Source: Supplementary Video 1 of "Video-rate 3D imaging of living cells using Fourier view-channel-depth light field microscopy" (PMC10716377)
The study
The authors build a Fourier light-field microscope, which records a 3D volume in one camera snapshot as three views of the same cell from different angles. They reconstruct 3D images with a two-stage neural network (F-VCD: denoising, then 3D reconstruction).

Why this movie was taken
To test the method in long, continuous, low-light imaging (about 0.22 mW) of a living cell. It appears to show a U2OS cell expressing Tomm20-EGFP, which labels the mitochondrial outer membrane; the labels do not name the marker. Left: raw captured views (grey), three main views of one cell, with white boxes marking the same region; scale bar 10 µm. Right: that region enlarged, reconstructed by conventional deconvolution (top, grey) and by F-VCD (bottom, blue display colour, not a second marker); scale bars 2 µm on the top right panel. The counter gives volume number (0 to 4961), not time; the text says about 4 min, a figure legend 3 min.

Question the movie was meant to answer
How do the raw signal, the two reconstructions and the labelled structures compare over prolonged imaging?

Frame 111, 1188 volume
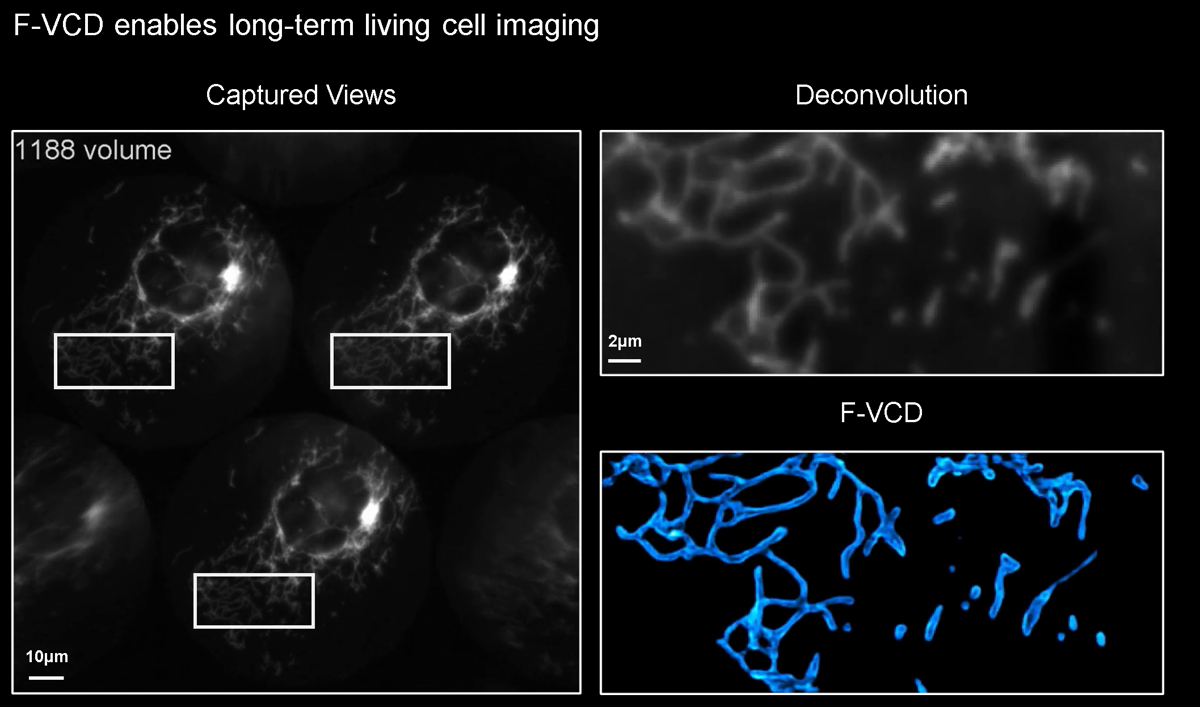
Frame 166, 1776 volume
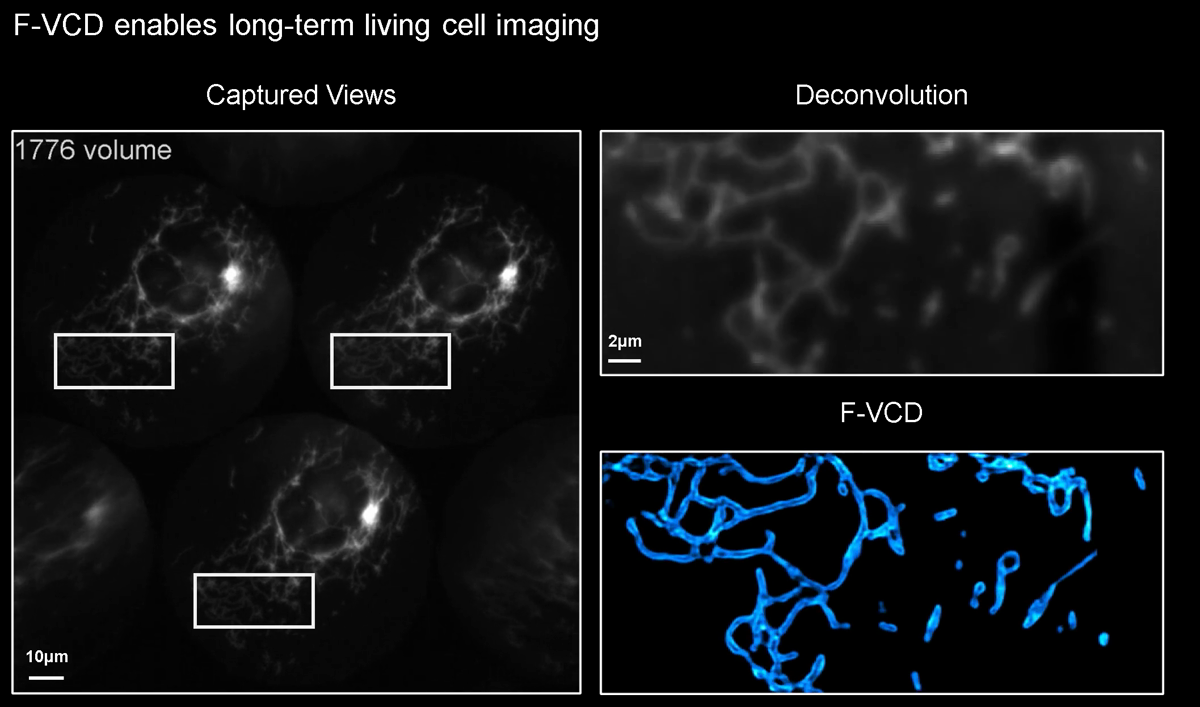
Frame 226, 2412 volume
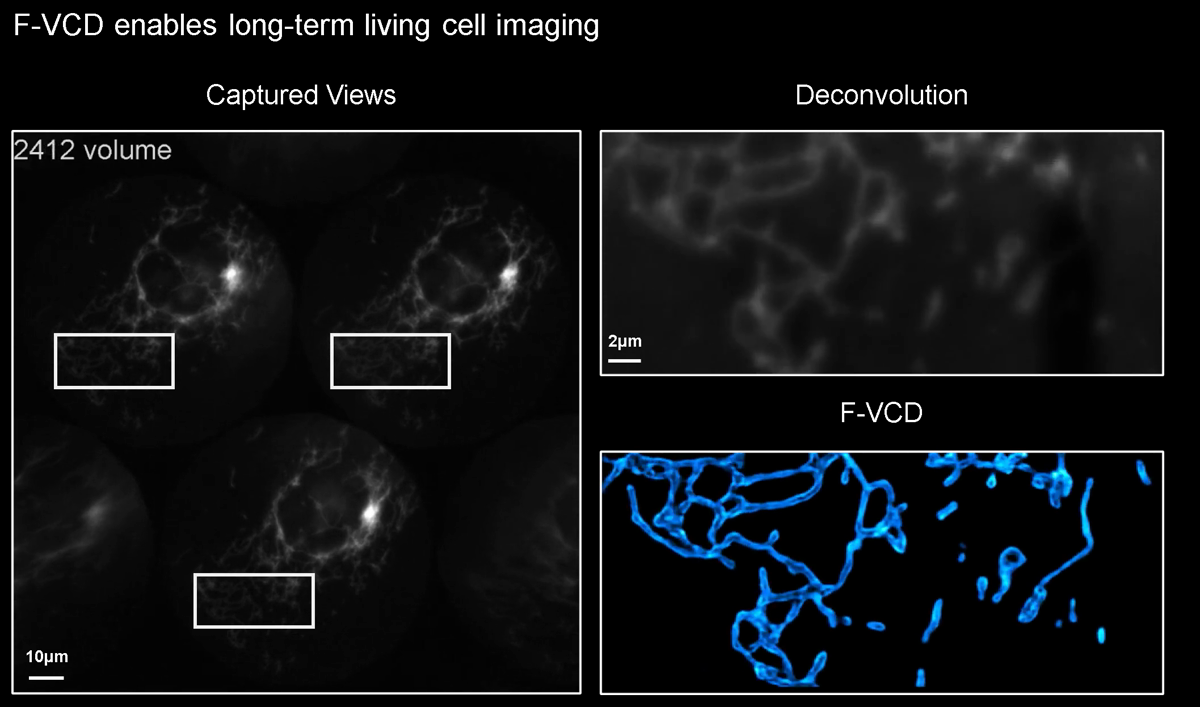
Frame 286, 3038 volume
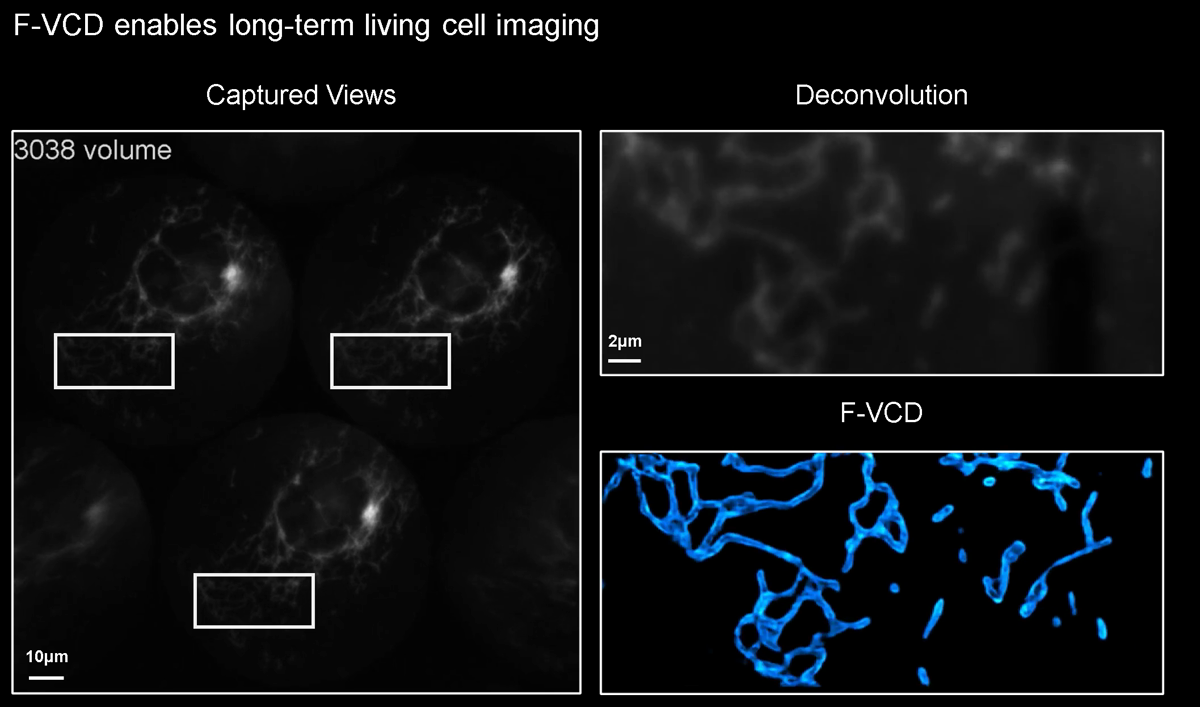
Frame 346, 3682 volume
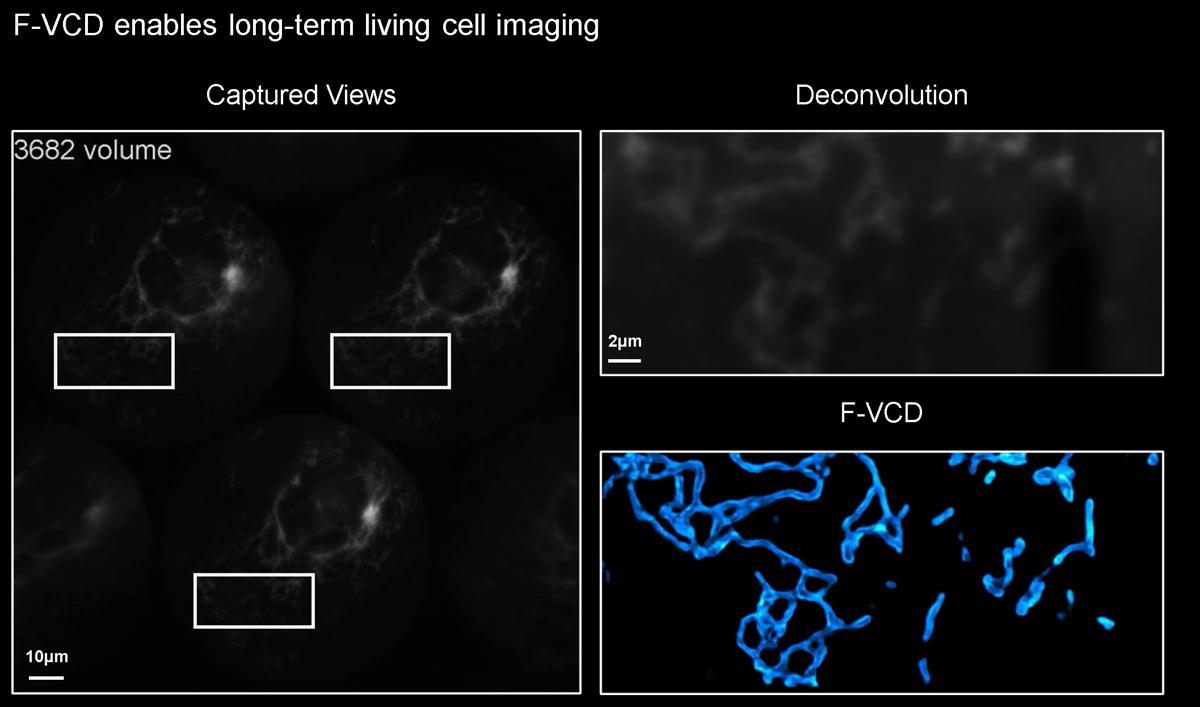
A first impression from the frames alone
The inter-cluster strand breaks close to where its two tips had met. Seen: the arm from the oval-ringed cluster and a prong of the looped cluster are joined by frame 149. The strand lasts about a minute. By frame 258 F-VCD shows a gap just above the looped cluster, and by frame 286 the upper end has drawn back. By eye, the gap lies near the original meeting point rather than at a random place along the strand. Known: outer-membrane docking can precede full fusion, and fission and fusion sites can coincide at ER contacts. Inference: this may have been a docked or outer-membrane-only joint that never matured, or a marked site used for both joining and cutting. The companion video's fusion label does not separate these. The site match is only by eye, because both clusters moved.

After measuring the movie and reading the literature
Mitochondrial bridge breaks away from its joining point
In one event in one living cell, two mitochondrial branches joined, stayed linked for just under a minute and separated, but the break was about one micrometre from where the tips met, so the event does not support the idea that the original joint gave way.

Mitochondria constantly join and divide, and published work says both can happen at the same ER-marked spots. The first reader noticed two mitochondrial clusters that join and later part, and thought the break lay where the tips had met. Everything here rests on one event in one cell. The tests that would show the cause, matrix mixing and ER or Drp1 labelling, cannot be run on this movie.

The joining and parting are real. The lower prong lengthens, bends up and meets the arm of the upper cluster between frames 148 and 149. With 20 volumes per second from Fig. 5b this is about 80 s, and it is the authors' own example of fusion (Fig. 5e; Supplementary Video 2). The strand thins at frame 253, opens at 257-258, flickers, and is apart from frame 270: a lifetime just under a minute. Deconvolution, which does not use the network, supports the lasting gap: contrast at the break falls from 0.4-0.5 of the neighbouring strand to 0.14-0.23. The early openings are weak there and may be partly reconstruction dropout.

The site match fails, in 1 of 1 event. In the main movie the tips cross a 24-pixel gap in one step. Supplementary Video 2 samples the approach every 50 ms; registered onto the main movie, it puts the contact near (847, 567). The first break is at (838, 581), 1.0 um away, falling to 0.8 um as the tips draw back; a tubule is about 0.45 um wide. In F-VCD the old meeting place stays continuous after the break. Deconvolution agrees until frame 292 but weakens by 300-308, and blur limits it. This meets the reader's own refutation test, in image coordinates. Membrane can flow, so the contact was not followed as a material point.

The break lies at the foot of the strand. From about frame 236 a free tip projects beyond the bend, and the gap opens roughly 0.4 um from it, by eye. That position is seen; that the branch caused the parting is untested. A joint that slid onto the prong's side is not excluded, and Tomm20 cannot tell docking from full fusion.

The nearest paper opened, PMC3359327, already describes fusion followed by fission; only a measured offset for one event is added. The source-paper passages read do not mention the later break, but supplementary figure images were not viewed. Interest is low: the useful result is that the apparent site match does not survive measurement.

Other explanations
1. The same marked site is used for joining and cutting (first reader). For: a weak spot that flickers before separation. Against: 0.8-1.0 um offset, about two tubule widths. A moving ER-marked site is not excluded. About 0.1.
2. A docked or outer-membrane-only joint that gives way. For: repeated opening and closing at frames 253-268; Tomm20 cannot report matrix mixing. Against: the old contact point is not where it parts. It needs a joint that slid down to the prong; the free tip from frame 236 makes the late joint look tip-to-side. About 0.14, not excluded.
3. The gap is network dropout in fading signal. For: flicker; deconvolution at 257-258 shows only weak thinning. Against: deconvolution later falls close to its pre-join level at the break. Unlikely for the lasting gap (from 270), possible for the first openings. About 0.04.
4. Crossing tubules in projection, never joined. For: a projection with axial resolution of about 400 nm. Against: the prong extends and bends to meet the arm, and the authors track it in 3D as fusion (Fig. 5d). About 0.02.

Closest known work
NEAREST, opened: PMC3359327, fusion followed by fission ('kiss and run') in HeLa and MEF cells; Fu-Fi was 0.24 of sequential pairs in HeLa, with short lifetimes for paired events. Same: the event class. Differs: 15-s frames, and no join-to-break distance in the passages read. What is left as new: only a measured offset for one event.
PMC9626967 (opened): review stating that Liu 2009 found transient fusions to be nearly half of all fusion events. Liu 2009 (PMC2771091) could not be opened, so what it says about separation sites is unchecked.
PMC9725753 (opened): cycles of fission and fusion occur at the same ER-defined nodes, citing Abrisch 2020. Differs: sites about 1 um apart here, ER not labelled.
PMC10052876 (opened): SLC25A46 foci at tips, branch points and fission/fusion sites. Compatible; no such marker here.
PMC3486901 (opened): tip-to-tip and tip-to-side fusion and fission as basic reactions.
PMC7478960 (abstract only): KIF5B-driven dynamic tubulation, a possible origin of the side branch.

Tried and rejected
- Main-movie frames alone leave the join uncertain by about 24 px (tips at (850,558) and (844,581) in frame 148), wide enough to make the match look plausible; Video 2 narrowed it.
- Deconvolution contrast with a 320-px panel offset blurred the break; repeated with the correlation-measured 316 px.
- Persistent brightness step near the old joint as a sign of blocked Tomm20 exchange: rejected, since thickness, depth and background are confounded.
- Many movie frames are repeats, so timing is limited to about 1-2 frames (about 0.5-1 s).
- Not done: raw views of the break (shown about five times smaller); position error of the registration; a count of other join-then-break events; a chance level for breaks beside branches.

